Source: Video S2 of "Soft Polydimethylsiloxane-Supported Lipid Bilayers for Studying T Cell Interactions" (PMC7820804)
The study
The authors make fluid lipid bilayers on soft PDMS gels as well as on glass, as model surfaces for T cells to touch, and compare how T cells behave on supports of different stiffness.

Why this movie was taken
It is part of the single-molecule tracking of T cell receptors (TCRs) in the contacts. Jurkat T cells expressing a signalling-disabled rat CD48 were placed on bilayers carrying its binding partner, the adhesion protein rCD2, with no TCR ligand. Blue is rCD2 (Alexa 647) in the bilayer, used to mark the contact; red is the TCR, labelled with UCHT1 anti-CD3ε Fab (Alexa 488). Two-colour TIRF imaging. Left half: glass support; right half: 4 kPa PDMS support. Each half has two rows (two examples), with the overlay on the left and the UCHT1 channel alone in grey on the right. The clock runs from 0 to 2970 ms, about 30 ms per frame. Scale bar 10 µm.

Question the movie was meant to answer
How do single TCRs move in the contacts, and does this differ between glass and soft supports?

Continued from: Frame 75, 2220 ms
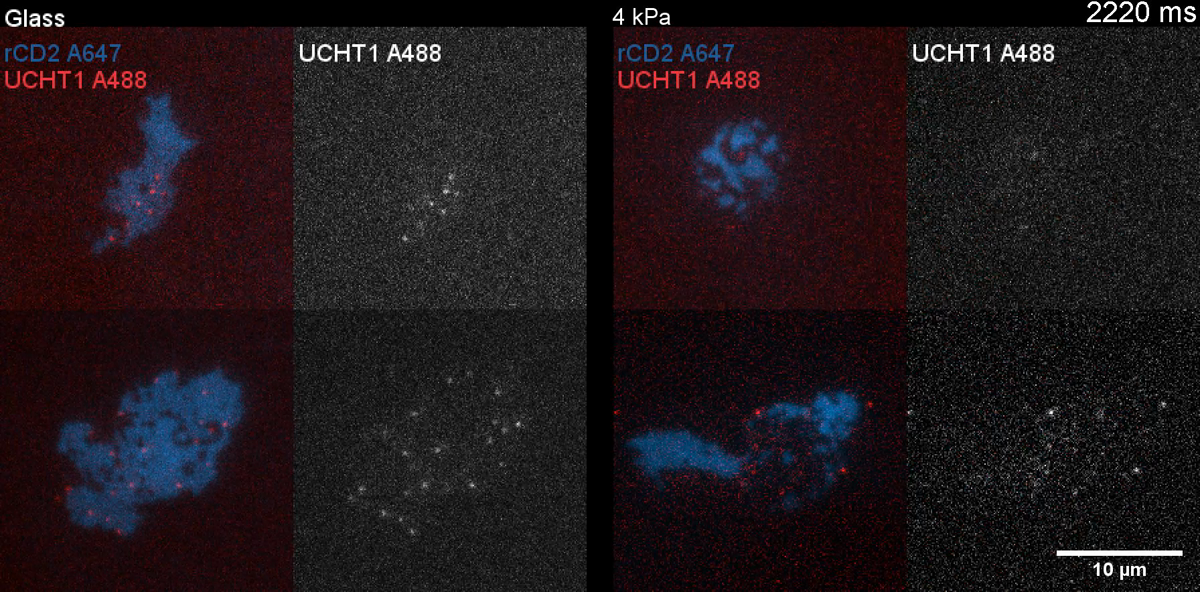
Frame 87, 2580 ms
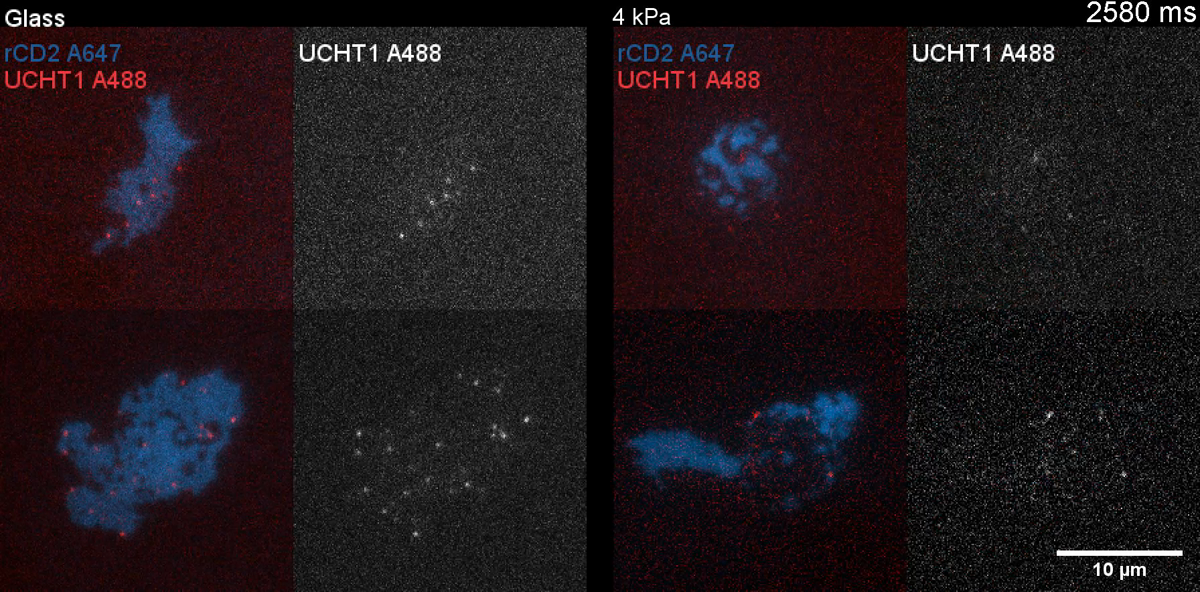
The TCRs still move independently, and the soft support now shows how two labels can imitate one moving receptor. On 4 kPa, the receptor on the patchy region's outer side seems to have moved about 1 µm. In fact it keeps its place until 2400 ms, when a second spot is lit about 1 µm away; the first is gone by 2460 ms, and the second then barely moves. That second spot lies exactly where a held spot stood until 1170 ms and again at 1620-1740 ms. A label fixed at one site for over two seconds and blinking there explains all three, so it is strongly confined, or Fab stuck to the support. The receptor at the patchy region's upper edge stays within about 0.4 µm, and the one outside the dense patch is lost by 2340 ms.

On glass, a receptor at the broad contact's outer margin moves about 0.7 µm outward, nearly all of it within 120 ms after 2370 ms, and is almost still before and after. Diffusion at the usual TCR rate would give about 0.2 µm in that time, so it may have briefly escaped a confining patch. In the elongated contact, the tail receptor shifts only about 0.3 µm. A spot appearing at this contact's edge by 2580 ms lies too far from its neighbours for a diffusive step, so it is probably another receptor. Stiffness remains unresolved.

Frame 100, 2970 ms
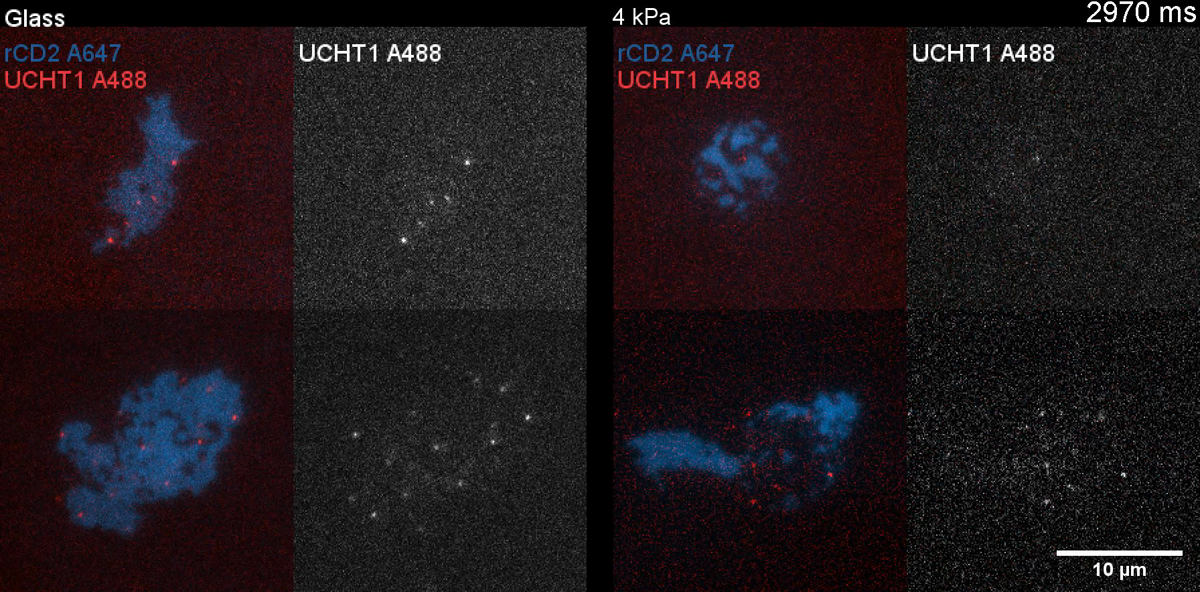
By the end of the recording, nearly 3 s, TCRs remain dispersed and individual, with no gathering inside any contact. In the elongated glass contact, the tail receptor fades at 2640-2700 ms, then returns in nearly the same place and is bright by 2850 ms, probably a blinking, held molecule; a second receptor could explain the added brightness. The receptor at that contact's edge drifts gradually and ends roughly 0.6 µm away. In the broad contact, a lower-lobe receptor creeps about 0.7 µm outward from 2760 ms, while the one at the outer margin now hardly moves, having run outward shortly before. Moving and held phases thus alternate in what looks like one receptor.

On 4 kPa, the spot on the patchy region's outer side stays within about 0.1 µm, at the site it marked from the start of the movie. Holding one position to the end favours a molecule anchored by actin, or stuck Fab, over slow diffusion. The receptor at the upper edge is lost by about 2790 ms, while another becomes visible near the lower edge by 2910 ms. In the compact contact few spots are left; one still sits at the gap in the rCD2.

Both supports show held receptors, and 4 kPa tracks are shorter and noisier; a stiffness effect needs displacement statistics from many tracks.

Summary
Jurkat cells adhere here as rCD2, which is mobile in the bilayer, binds signalling-disabled rat CD48 and accumulates where the membranes are close. With no TCR ligand, receptors should diffuse within the cell's own membrane, slowed or paused by local obstacles such as cortical actin. Adhesion was already established at 0 ms. The rCD2 image keeps the same brightness and grain throughout and is probably one snapshot repeated, so the movie cannot show whether adhesion changes.

TCRs stayed dispersed and moved individually, and no central cluster formed by 2970 ms. Some made quick runs between still periods: on glass, about 1.1 µm inward by 180 ms, and about 0.6 µm outward within 120 ms after 2370 ms. Others stayed at one site, blinking: one 4 kPa site was lit to 1170 ms, at 1620-1740 ms and from 2400 ms, so the apparent hop near 1200 ms was probably two dyes. One spot in the compact 4 kPa contact differed: from 300 to about 2010 ms it travelled about 4 µm in a straight line. Abrupt losses were probably bleaching or blinking.

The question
Partly. Single TCRs mix undirected movement with periods of being held, on both supports. Over 210 ms the tracked spots moved a median of about 0.16 µm in the elongated and 0.28 µm in the broad glass contact, against 0.17 µm in the compact and 0.13 µm in the patchy 4 kPa contact. The two glass cells differ from each other as much as the supports do, so I see no clear stiffness effect; that does not show equal mobility. There are only two examples per support, spots can be swapped in the crowded glass contact, and noise and bleaching hide fast movers on PDMS. Stiffness needs displacement statistics from many cells, corrected for localisation error.

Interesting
1. A labelled spot crosses the compact 4 kPa contact in one line at about 2.3 µm/s, slowing near 900 ms, while its neighbours stay put (300-2010 ms). That is far faster than actin flow, which averages about 0.09 µm/s in Jurkat contacts (PMC2912367), and farther than diffusion allows. I am confident the motion is directed; a TCR-carrying vesicle on a microtubule is my best guess. Label microtubules, add nocodazole, and acid-strip surface Fab to see whether the spot is internal.

2. Some labels keep one site for seconds while others in the same membrane move: the outer site of the patchy 4 kPa region (0, 1680, 2580 ms) and a site in the elongated glass contact (420, 1830 ms). Actin anchoring is plausible, stuck Fab equally so. Track photostable Fab before and after latrunculin, with cell-free bilayers as control.

3. In the lower 4 kPa example, the large dense rCD2 patch has almost no distinct TCR spots, while the patchy region has many throughout (0, 540, 2970 ms). On glass most TCR spots lie within rCD2, so dense adhesion alone does not exclude them. It could be a second, poorly labelled cell, local TCR depletion or uneven focus; I am sure of the difference, not of its cause. Label the whole cell membrane and total TCR, and compare with a size-matched inert membrane protein.

